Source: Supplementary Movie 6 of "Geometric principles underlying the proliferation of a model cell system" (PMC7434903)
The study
The authors grow Bacillus subtilis L-forms (variants without a cell wall, which proliferate without the FtsZ division machinery) in agarose microfluidic channels of different shapes and widths, and follow growth, chromosomes and division by time-lapse microscopy.

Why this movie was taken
It uses a chip (No. 33) whose narrow straight channels are interrupted by wider diamond-shaped chambers, so one cell can occupy both shapes. Chip tracks are 0.6, 0.7 or 0.8 µm wide (the paper gives 700 nm for the narrow parts here) and about 1.6 µm high; diamonds are 3.4 µm at their widest and 20 µm apart, centre to centre. Left panel: bright field, showing cells and channel outlines. Right panel: the same field in HU-GFP fluorescence; HU binds DNA almost non-specifically, so white signal marks chromosomal DNA (nucleoids). Brightness may be saturated. Strain 4741 also carries an mCherry reporter, not shown. No drug to block DNA replication is mentioned. 5 min per frame; some frames in the file may be repeats. No clock or scale bar is evident in the frames supplied.

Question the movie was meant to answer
How are chromosomes arranged in the straight and diamond-shaped parts of the channel as the cell grows?

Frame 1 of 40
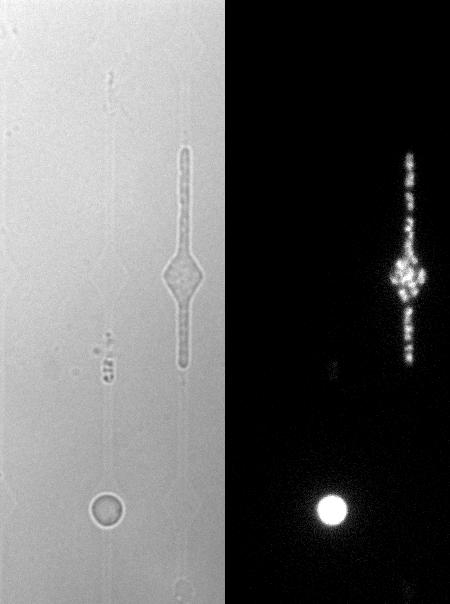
This is a single wall-less *Bacillus subtilis* L-form growing as one continuous membrane-bound cell, moulded by its agarose channel. Without a peptidoglycan wall, it has no rod shape of its own. In other work, L-forms proliferate without FtsZ: excess membrane synthesis raises surface area relative to volume, and the cell deforms and splits. Chromosomes replicate from a single origin, and daughter copies separate through processes that include SMC-driven compaction and probably entropic repulsion between DNA polymers, which a narrow tube should favour. The experiment tests how geometry affects that order, since this cell experiences both shapes within one cytoplasm.

The cell already spans a diamond and has an arm in the narrow track on each side, about 19 µm in all judging by the chamber spacing. It is polyploid: HU-GFP marks many separate DNA masses, with no septum or constriction between them. In the arms the nucleoids lie in single file with DNA-poor gaps, whereas in the diamond they crowd side by side in a cluster without an evident axis.

In a neighbouring track, a rounded cell glows uniformly with HU-GFP. It may be unhealthy, with dispersed DNA or freed HU-GFP, but saturation could hide individual nucleoids.

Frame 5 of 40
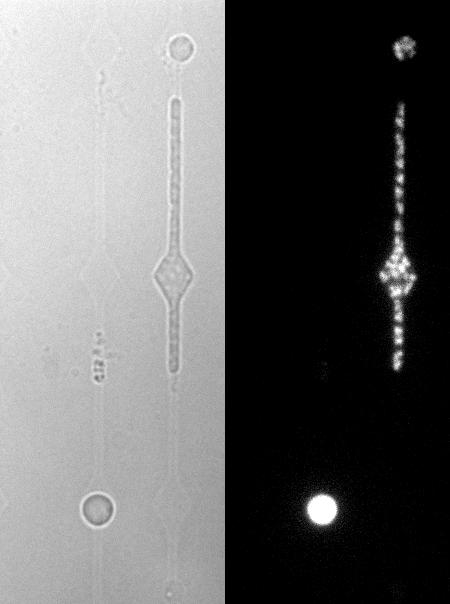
The L-form is growing almost one-sidedly. Over a nominal 20 minutes its longer arm gains about 4 µm, nearly all in the first two intervals, while the opposite arm barely advances. The soft cell probably expands where resistance is least. The lengthening arm fills with more nucleoids, now evenly spaced in single file, consistent with ongoing replication and separation along the axis, though DNA sliding out of the diamond could contribute. In the diamond they remain clustered without evident order.

As this arm stops advancing, a second HU-GFP-positive cell appears in the next chamber, first pear-shaped and tapering toward the arm, then round with several jumbled nucleoids. It probably pinched off the tip, although no scission is visible. The arm's HU-GFP signal falls by about a fifth as the body appears, against less than a tenth in the rest of the cell, while the total stays nearly level. The arm did not shorten, though, so it would have had to surge and be cut back between frames, and arrival from farther along the track remains possible. The body's rounding shows membrane tension acting without a wall.

The saturated neighbour has not grown, supporting poor health.

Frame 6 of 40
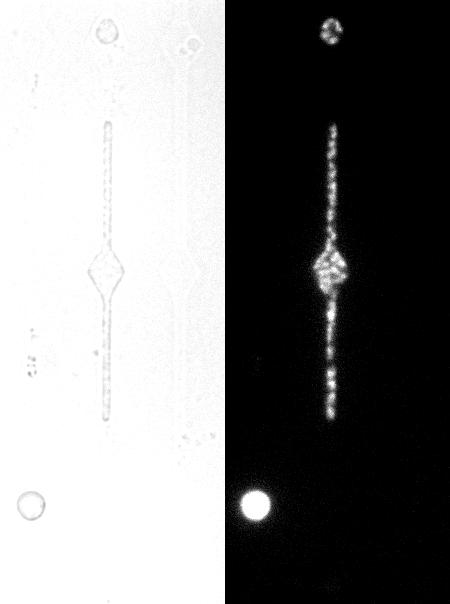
The L-form has shifted its contents through the diamond while continuing to grow. The formerly short arm gains about 4.5 µm as the longer one retracts about 2.5 µm, leaving roughly 13 µm on each side. The net gain is near 2 µm, so bulk transfer accounts for about half the advance. The earlier one-sided growth was therefore not a fixed polarity. A wall-less cell can slide as pressure or channel resistance changes; the abrupt field and illumination change suggests the chip or stage was disturbed, and perhaps that more than 5 minutes passed.

The advancing arm holds roughly twice as many nucleoids, too many to come from replication alone in 5 minutes, so DNA probably slid out of the diamond. These nucleoids fall into single file with uneven gaps, whereas those in the diamond stay crowded and unordered, suggesting that local width sets their arrangement.

The cell in the next chamber keeps several nucleoids around a DNA-poor centre. Its gap from the retracting arm has widened, with no visible tether.

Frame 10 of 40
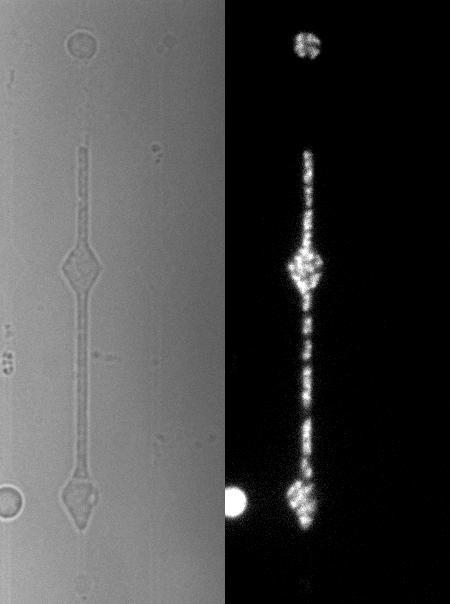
The L-form probably divided without a septum, shedding the tip of its advancing arm into the next chamber. The arm first gained about 4 µm, then shortened by about as much as a bent, two-lobed body full of nucleoids appeared just ahead of it. Scission fell between frames. The body carries more than twice the HU-GFP signal the arm lost, so the arm must have surged farther into the chamber before pinching if it is the only source. Arrival from the other side seems less likely, since a small round body already sits in the exit track. Where a tube opens into a chamber, membrane tension probably favours pinching at the neck.

The arm then regrew about 5 µm to the chamber mouth, while the opposite arm retracted from about 13.5 to 11 µm. Growth therefore adds to sliding through the central diamond. The shed cell now fills much of its chamber, and a line across the neck suggests it abuts the arm, though fusion cannot be excluded.

Nucleoids in the arm remain in single file as the gaps shift; those in both chambers lie side by side, supporting local width as the organiser.

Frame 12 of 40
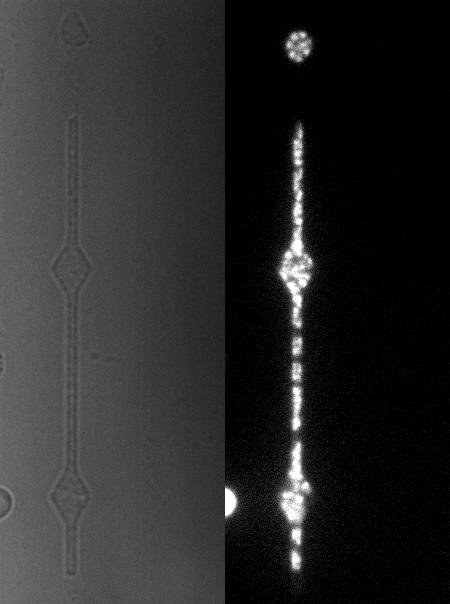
The long L-form is now growing at both ends, and it probably pushes the shed cell ahead of it. The arm opposite that cell regains almost 3 µm, mostly in the second interval, undoing its earlier retraction, while the other arm enters the chamber. Midway, an oblique boundary and a DNA-poor gap separate its leading nucleoids from the shed cell's, which argues against fusion. That boundary is less clear by the end. The shed cell extends about 4 µm toward and into the exit track, fastest at first, by displacement, its own growth or both.

Its leading nucleoids, which lay side by side in the chamber, now sit in single file. Replication is too slow to explain this within minutes; confinement has probably rearranged existing chromosomes. Between chambers, nucleoids advance about 2 µm in largely unchanged order, as expected if they ride with moving cytoplasm.

The rounded cell in the opposite chamber becomes two-lobed, then its DNA rounds up again, so this deformation did not lead to division.

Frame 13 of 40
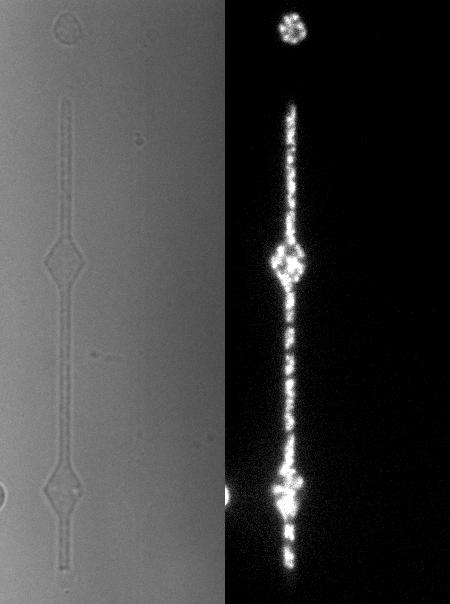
The L-form now lengthens at one end only. The arm facing the rounded cell gains about 1 µm, while the leading tip beyond the opposite chamber stalls after its earlier rush. It stops against a small round body, about 2 µm across and faintly HU-GFP-positive, that has sat in this exit track since the first frame. The body is probably a dead cell or remnant that blocks the track, which would leave the other end as the easier direction.

Between chambers, nucleoids keep their order and nearly their positions, so there is little bulk flow here. The last DNA stretch before the chamber lengthens by roughly half a micron and its lumps become more distinct, narrowing the gap ahead. Local spreading or segregation along the axis could explain this, but one interval cannot show replication. In the central diamond, nucleoids rearrange around DNA-poor spaces without forming a file, again fitting weaker confinement.

Inside the opposite chamber, the DNA lobes lie close together and the boundary with the shed cell is still unresolved, so contact and fusion remain indistinguishable.

The rounded cell shifts about 1 µm away from the advancing arm, probably a loose, separate cell carried by fluid.

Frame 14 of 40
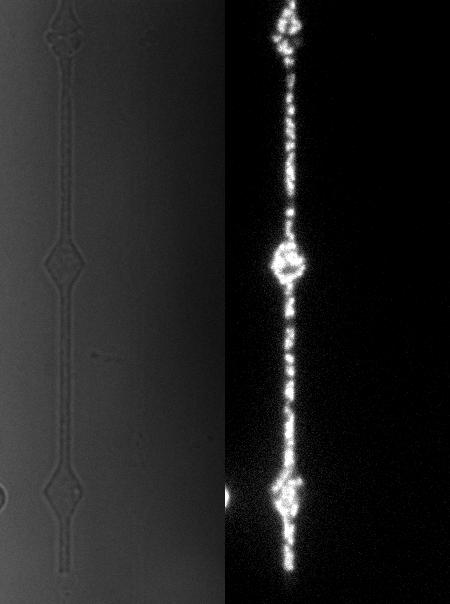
The L-form surges toward the rounded cell and probably pushes it out of its chamber. The arm gains about 4 to 5 µm to reach the chamber mouth, while the far tip barely moves and the nucleoids between the two lower chambers nearly hold position. With no matching retraction, bulk transfer cannot explain this, so net growth is likely. HU-GFP in and beyond the newly reached chamber nearly doubles, more than the rounded cell could replicate in one interval, so the arm probably brought DNA in.

In that chamber, a curved boundary divides a lobed body near the arm from DNA extending into the exit track. This fits the arm entering and squeezing two separate cells together, although fusion, or the rounded cell reaching back, remains possible. About 2 µm short of the chamber the arm's outline is weaker and its DNA dim, perhaps an early neck or a meeting point of two ends.

In the lengthened arm, nucleoids stay in single file but form smaller, more separated masses, with a new gap near the central diamond. The file was probably drawn outward and spread by growth. Nucleoids in all three chambers remain clustered, some around DNA-poor spaces, again tying order to narrow width.

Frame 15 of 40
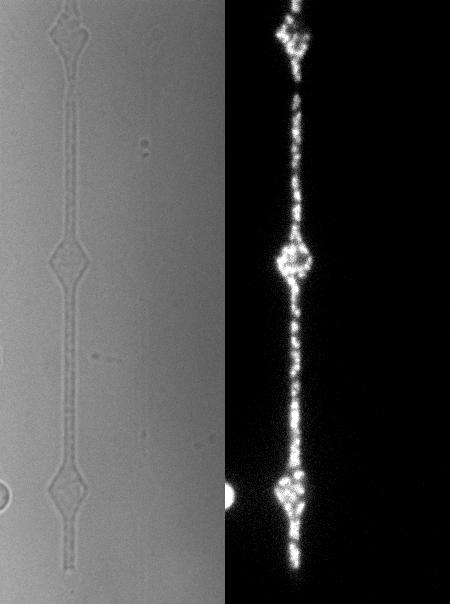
The L-form has probably shed another arm tip at a chamber mouth, again without a septum. The arm had just reached the chamber opposite the shed cell. Now it ends about 2 µm back in the track, beyond a gap about 1 µm long that lacks HU-GFP and has only a faint outline. On the chamber side, a body with a DNA-filled tail tapers toward it. A tapering tail followed by a gap fits membrane pinching, though scission itself is not visible. The arm may instead have retracted while the rounded cell extended back, and a thin tether could go undetected.

The arm's nucleoids remain in single file, and the gap near the central diamond has largely closed, consistent with the file sliding inward. The far tip stays put, so the retraction does not appear there as growth.

In the chamber near that tip, the earlier oblique strands have become a cluster of distinct lumps. The central diamond's DNA still surrounds a DNA-poor space. Neither forms a file, as expected under weaker confinement.

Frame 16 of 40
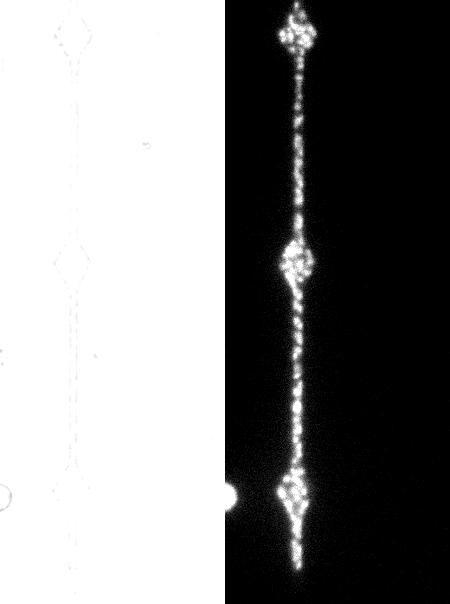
The L-form has closed the gap at the chamber mouth, which leaves last interval's tip-shedding reading undecided. Nucleoids now run without a clear break from the central diamond to the chamber opposite the shed cell. The arm could have regrown about 3 µm and met a separate body, or one cell could have stayed joined by a DNA-free tether. The overexposed bright field hides any membrane between them.

The last 5 µm or so before that chamber holds small, dim nucleoids in single file, with larger, brighter ones behind. DNA was probably drawn out thinly as the arm extended, rather than newly replicated. The far tip holds still, so it does not visibly pay for this extension.

In the central diamond, DNA lumps now occupy much of the former DNA-poor space without forming a file. Between the lower chambers, the nucleoids form a more regular series of separate masses, as confinement predicts, though sharper focus could contribute.

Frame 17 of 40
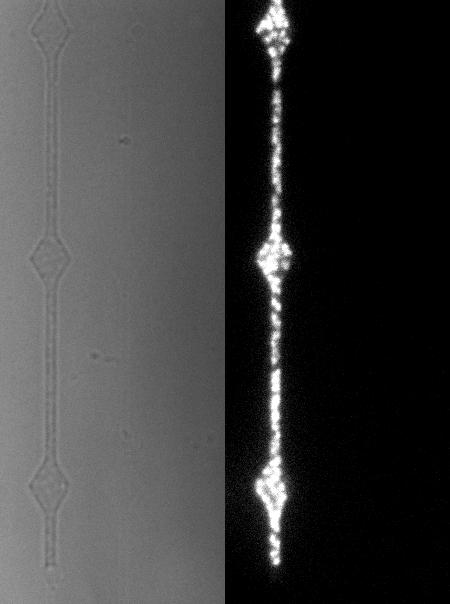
The L-form is probably pushing its contents toward the chamber opposite the stationary far tip. Between the central and lower chambers, a recognisable dim nucleoid and its neighbours sit about 1 µm closer to the central diamond, with their order kept, as expected for bulk cytoplasmic flow. Beyond that diamond, the sparse stretch of small nucleoids has filled with larger masses, and more DNA occupies the next chamber and its exit track. Because the far tip has not retracted, growth along the cell could supply this flow, although redistribution within the chambers could also contribute.

A DNA-poor gap of about 0.6 µm now lies roughly 2 µm short of that chamber. The cell outline is also clearly weaker there than along the rest of the arm, so two cell ends may abut at this point or a thin neck may join them. Ordinary spacing between nucleoids would not explain the weak outline, but no membrane is resolved and division remains unproven.

Nucleoids stay in single file in both tracks, some nearly touching, while DNA in the diamonds remains clustered side by side. Flow thus moves the chromosomes without erasing the width-dependent arrangement.

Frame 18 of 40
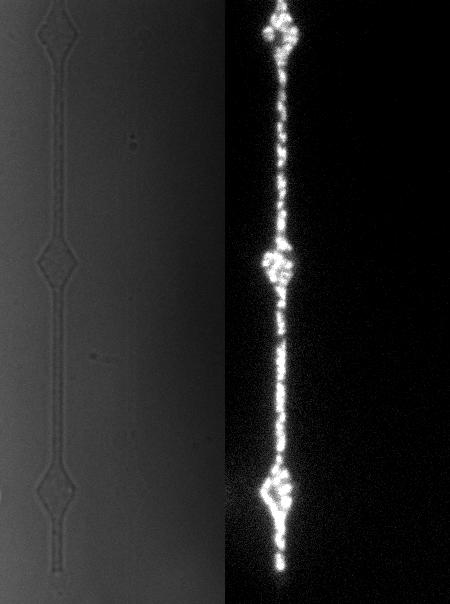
The L-form probably keeps sliding its contents toward the central diamond while its far tip stays fixed. Between the lower chambers, the clearest DNA-poor gap now lies about 2 to 3 µm closer to that diamond, if it is the same gap, with a longer DNA mass behind it. That mass could be a stretched nucleoid, separating copies or neighbours pressed together; one interval cannot distinguish replication.

Past the lower chamber, DNA looks more continuous in the exit track, but the image is brighter and the gap nearest the tip has not moved, so there is no sign of flow toward the blocked end. The chamber itself now has a larger DNA-poor space bordered by nucleoids, consistent with some DNA leaving toward the central diamond or simply rearranging inside.

Toward the upper chamber, nucleoids form a more distinctly spaced single file. The earlier gap no longer stands out and the outline there is more nearly continuous, so either the ends press together or a neck has widened; a wide, lasting separation is unlikely. The upper chamber's DNA also rings a DNA-poor space, so the wide regions still impose no linear order.

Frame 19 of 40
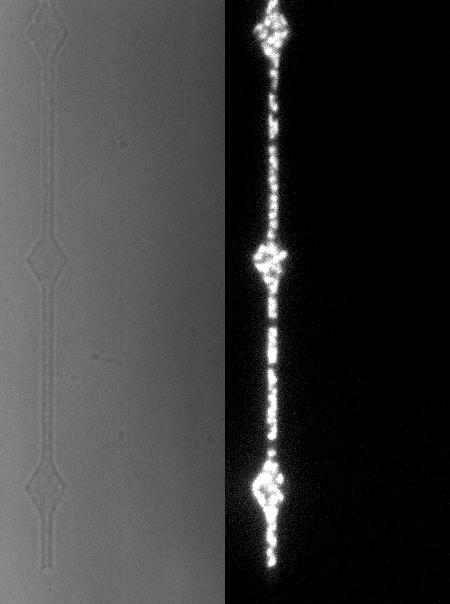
The L-form is probably still moving its contents toward the upper chamber by bulk flow while its far tip holds still. Allowing for field drift, the DNA file between the lower chambers slides about 1 µm toward the central diamond. The leading long mass keeps its length of roughly 3 µm, so the slide shows no sign of stretching or segregating it. Behind the file, a gap of almost 1 µm opens at the lower chamber mouth and leaves one small nucleoid there, as if part of the file pulled away. With no visible constriction, this need not mark division.

Beyond the central diamond, a clear gap lies about 2 µm closer to the upper chamber, if it is the same gap. Many small, regularly spaced nucleoids trail it, probably drawn from the diamond or spread along the axis; five minutes is too short for replication alone. The upper chamber's DNA-poor centre has filled with lumps and the lower chamber's has shrunk. Both remain clustered, so width still sets the order.

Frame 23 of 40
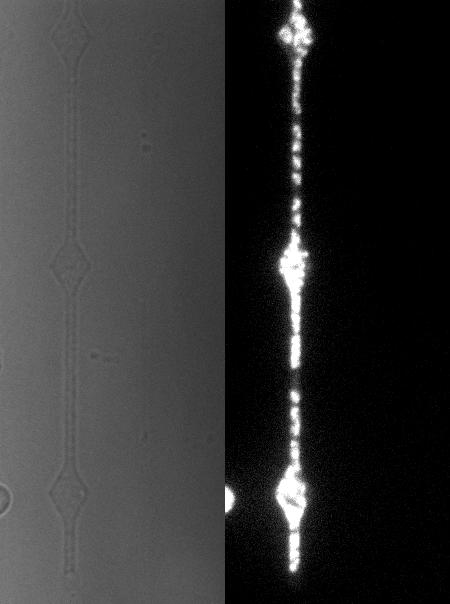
The L-form keeps exporting its contents from the lower chamber toward the central diamond while its far tip stays fixed. The DNA-poor gap near the lower chamber mouth, if it is the same one throughout, moves roughly 6 µm up the track, fastest in the last interval, and widens from about 1 to nearly 2 µm. The single nucleoid left behind it becomes a file of several, so the chamber is probably feeding clustered chromosomes into the track one after another.

By my rough estimate, this shift equals about a third of the cell volume behind the gap, which growth over 20 minutes could perhaps supply; emptying of the chamber could contribute. The gap shows no constriction, so division remains unproven.

Ahead of it, nucleoids press into a nearly continuous file entering a fuller central diamond, although brightness there is saturated. Toward the upper chamber they emerge as separate masses, many about 1.5 µm apart. The same cytoplasmic stream thus carries DNA through disordered clusters and linear files, supporting width rather than chromosome history as the organiser.

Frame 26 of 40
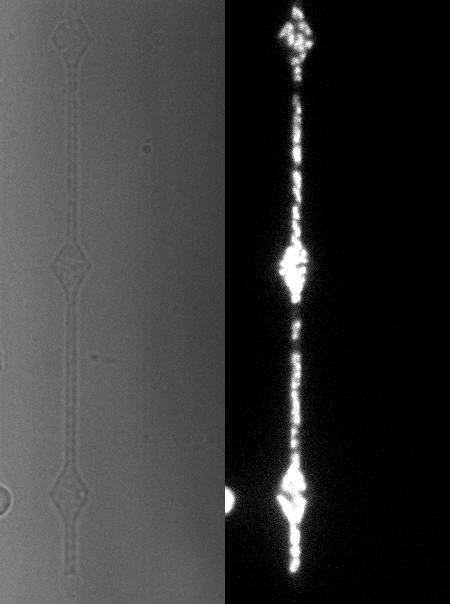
The L-form keeps streaming toward the upper chamber, probably driven by growth behind the flow. The DNA-poor gap travels about 6 µm at a steady 2 µm per interval to the central diamond's lower mouth, while the far tip stays fixed. The lower chamber remains packed with DNA, though split by a DNA-poor slit, which weakens chamber emptying as the main source. By rough estimate, volume behind the gap rises by a quarter in a nominal 15 minutes.

The file behind the gap nearly doubles in length, probably through feeding from the chamber and spreading; replication may contribute but cannot be isolated. The dense file ahead enters the central diamond and re-forms a cluster, again showing that order is reversible.

Near the upper chamber, a DNA-poor gap about 1.4 µm long appears and then stays in place, narrowing as nucleoids close up behind it. The cell outline is much weaker at this gap than along the rest of the track, and a rounded outline lies inside the chamber beyond. A separate cell there, abutting the arm or joined to it by a thin neck, is therefore likely, but the membrane is not resolved and division remains unproven. Material streaming into a fixed, sealed boundary would have nowhere to go, which favours a neck or repeated pinching.

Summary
A *Bacillus subtilis* L-form has no wall to set its shape, so its growing membrane and cytoplasm take the channel's form and its chromosomes ride along. At 0 min one polyploid cell spans about 19 µm. It grows unevenly to 20 min, then shifts through its diamond by 25 min. Rounded or two-lobed bodies appear near its tips at about 15 and 35 min, probably pinched off, though scission is never seen. By about 70 min the cell, perhaps with separate neighbours, fills three chambers and about 50 µm of channel. More nucleoids over this length imply continued replication, although cells entering from elsewhere could contribute.

From about 60 min one tip stalls against a small round body already in its track. DNA then streams toward the other end. One gap appears to travel from the lower chamber mouth (90 min) through the central diamond (130–145 min) to near the upper chamber (160 min). A dense DNA mass ahead of it packs into that chamber; spaced nucleoids follow in single file until the movie ends at 195 min. Times are nominal.

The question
The movie answers this clearly for local arrangement. In straight parts, nucleoids form a single file, sometimes nearly touching; in diamonds, several lie side by side without a common axis. The order is reversible: clustered DNA forms a file in the exit track (frame 12), a file re-clusters on entering the central diamond (frames 23–26), and clustered DNA leaves it as a file again (frames 28–31). Width therefore appears to set the order.

Mechanism is answered only partly. Flow, spreading and replication are mixed, HU-GFP cannot distinguish sister chromosomes, spacing stays irregular, and saturation hides nucleoids in several chamber clusters.

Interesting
First, the stream speeds up from about 0.2–0.5 µm/min in the lower track (frames 19–26) to nearly 1 µm/min beyond the central diamond (frames 30–33). Growth along the whole cell predicts this, because more growing volume lies behind the gap. The rough volume behind it doubles in about 45 min, close to the length doublings I measured for two cells in the paper's Movie 4 (about 43 and 60 min). I am fairly confident of the flow and moderately of growth as its cause. Photoactivated cytoplasmic protein and a membrane-synthesis inhibitor would test it.

Second, possible scissions cluster near chamber mouths (frames 4, 8, 15). At one mouth the outline stays weak at the same place, though to varying degrees, from frames 14 to 26 while DNA streams toward it, suggesting a narrow neck or repeated pinching. Confidence is moderate for the weak outline, low for scission. Membrane dye, photobleaching across the neck and different mouth angles would test this.

Third, chamber nucleoids sometimes ring a DNA-poor centre that later fills (frames 15–19). This could be an internal vesicle, DNA held near the membrane, or chance packing. I am confident of the pattern, not its meaning. Three-dimensional imaging with membrane and cytoplasmic markers would distinguish these.

